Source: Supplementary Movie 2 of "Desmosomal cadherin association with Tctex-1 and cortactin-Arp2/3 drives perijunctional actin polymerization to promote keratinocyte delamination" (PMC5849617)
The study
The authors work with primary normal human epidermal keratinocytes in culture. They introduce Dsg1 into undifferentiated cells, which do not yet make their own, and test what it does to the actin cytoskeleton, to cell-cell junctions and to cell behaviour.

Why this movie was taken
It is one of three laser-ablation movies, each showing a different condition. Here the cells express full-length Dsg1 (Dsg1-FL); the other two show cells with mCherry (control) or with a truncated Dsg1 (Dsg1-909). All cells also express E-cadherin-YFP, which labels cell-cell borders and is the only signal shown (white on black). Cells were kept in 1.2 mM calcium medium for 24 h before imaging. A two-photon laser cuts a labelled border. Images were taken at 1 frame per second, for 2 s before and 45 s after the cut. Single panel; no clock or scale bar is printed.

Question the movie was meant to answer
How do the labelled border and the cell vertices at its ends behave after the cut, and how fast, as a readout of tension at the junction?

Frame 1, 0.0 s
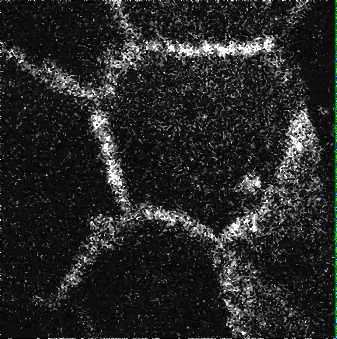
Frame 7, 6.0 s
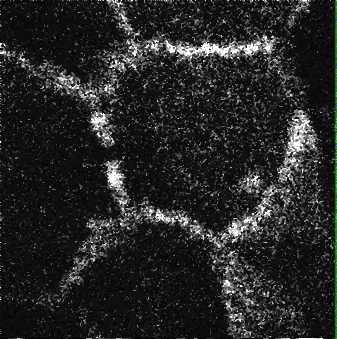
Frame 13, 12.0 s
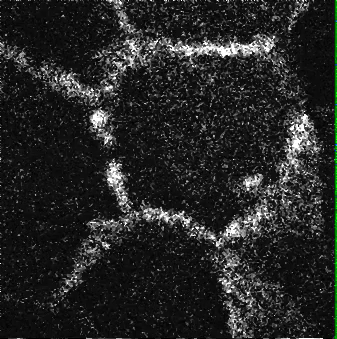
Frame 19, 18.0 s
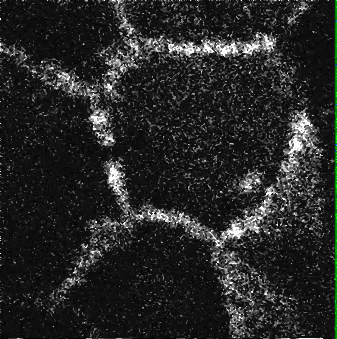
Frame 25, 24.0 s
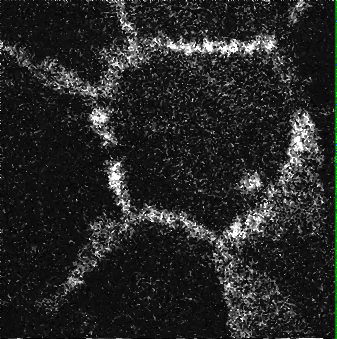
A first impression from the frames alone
One constant drift rate fits the whole separation, so the movement may not be a response to the cut. The notes describe a quiet start followed by a late drift. Their own values (about 1% at 6 s, 2% at 12 s, 3% at 18 s, 5% at 24 s, 7% at 30 s, 8% at 36 s, 10-11% at 46 s) lie close to a straight line of roughly 0.23-0.24% per second from the time of the cut, and almost as close to one from the first frame. At that rate the 2 s baseline would show only about 0.5%, below detection, so a drift that existed before the cut cannot be excluded. Inference: true cut-induced recoil may be close to zero, and most of the 10% could be ongoing tissue or focus movement. That would make the contrast with the mCherry and Dsg1-909 movies larger than the raw end values suggest, and it would bias late-time recoil values in this condition upward.

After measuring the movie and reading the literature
Late sheet-wide stretch inflates weak recoil after cut
In one movie of a cut border between Dsg1-expressing skin cells, the ends barely part for about 8-12 seconds and then separate while uncut borders across the view also begin to move, so the final 10% opening is not all local recoil, but neither is it a constant drift present from the start.

What cannot be tested comes first: there is one Dsg1-FL cut, two seconds of baseline and no uncut field, so movement before the cut cannot be measured.

A border under tension should part fastest right after it is cut. The first reader noted that this one seems to part at one steady rate and suggested a drift already under way. Its values are right: 2.0% at 12 s, 5.9% at 24 s, 10.7% at 45 s, mean 0.245%/s. But the rate is not constant. The cut pair prefers an onset near 8 s (dAICc 8.7-9.4 over straight lines; bootstrap p=0.018). Elsewhere the quiet start is plainer: 23 of 24 moving border points start at 6 s or later, against 0 of 48 and 3 of 29 in the mCherry and Dsg1-909 movies, and the central cell's area is unchanged at 12 s before growing 5.7%. One measurement disagrees: the partly visible bottom cell fits a line from frame 1, noisily. A constant drift as the sole account is unlikely.

The other half of the idea partly holds. Uncut vertices predict 5.4 of the 10.7%, though leaving one out moves this between 4.7 and 9.1%. So the late opening is shared with uncut borders. Shared does not mean unrelated to the cut: in both controls the uncut field also stretches, at once.

The cause is untested. The movement is a deformation rather than a shift (R2 0.78 against 0.28) and does not follow border width or blurring, which weakens a focus change. Both flanking cells open while borders press into the bottom cell, as slow relaxation would do. Against that, movement neither weakens nor lags with distance, unlike mCherry; but Dsg1-909, a clear recoil, shows neither either, so that test is not decisive. I favour late relaxation at about 45%, with focus change and unrelated tissue movement at about 20% each.

For the paper, the effect is small. Subtracting field motion takes FL/mCherry from 0.26 to 0.21. The published Dsg1-FL mean rises promptly and flattens near 2.9 um; its late slope, by eye about 0.03 um/s, limits any steady drift to about 1.2 um (inference). So prompt recoil exists on average, and this example is weaker than its group. Fig. 6a shows the same 10% opening. The nearest opened paper, on anillin, already notes focus drift and separates local from tissue strain; a recoil protocol uses a pre-cut control. New here is only this one example's late shared movement.

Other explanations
1. Constant drift from before the cut (first reader). For: the cut pair looks nearly straight; bottom-cell outline fits a line from frame 1; 2 s baseline cannot exclude it directly. Against: 23 of 24 moving border points and the central-cell area are quiet until 6 s or later. About 5% as sole account.
2. Focus or tilt change starting about 12 s. For: 15 of 29 points broaden, 14 of 29 dim >10%; weak link of movement to dimming (rho -0.37, p=0.05). Against: movement does not follow border width (rho -0.00, p=0.98) or broadening (rho -0.02, p=0.92); broadening is as common in controls (36 of 55, 25 of 39). About 20%.
3. Tissue movement unrelated to the cut, starting by chance at about 12 s. For: no distance decay or lag. Against: opening of both flanking cells. About 20%.
4. Ordinary exponential recoil scaled down. Worst model here, though it describes the group mean. About 5%.
5. Label bleached, cortex not severed. Gap 17.7 to 20.0 px while vertices part by 12 px; gap widens little in the two clear recoils too (22 to 26, 24 to 31), so not decided. About 5%.

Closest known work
PMC5849617 (source; opened): slower FL recoil plotted; no late onset or background motion. PMC6424563 (nearest; anillin, Xenopus; opened passages): junction ablation with 45 s vertex curves, reduced recoil in one condition, one video noted as drifting out of focus, local versus tissue strain measured after medial-apical ablation; differs in organism, and in the passages read no late onset. PMC10366990 (recoil protocol; opened passages): pre-cut frame pair as negative motion control; same concern. PMC4821876 (Neogenin, Caco-2; opened passages): about fourfold smaller recoil, same readout. PMC4090201 (desmosome loss and tension; abstract only). Left as new: only that this one published example has a late, shared field movement.

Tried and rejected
No duplicated or spliced frames or intensity jump. An apparent spread of onset away from the cut in 8 hand-picked borders vanished with 24 points. My earlier use of synchrony and lack of decay as evidence for drift was withdrawn: Dsg1-909 behaves alike. My earlier leaning to focus change was lowered after the width test. "Half" of the opening being field motion was widened to 44-85%. mCherry TL vertex lost tracking and was excluded. Field subtraction changes FL/mCherry only from 0.26 to 0.21 and FL/909 from 0.41 to 0.37, and removes real propagated recoil in controls.

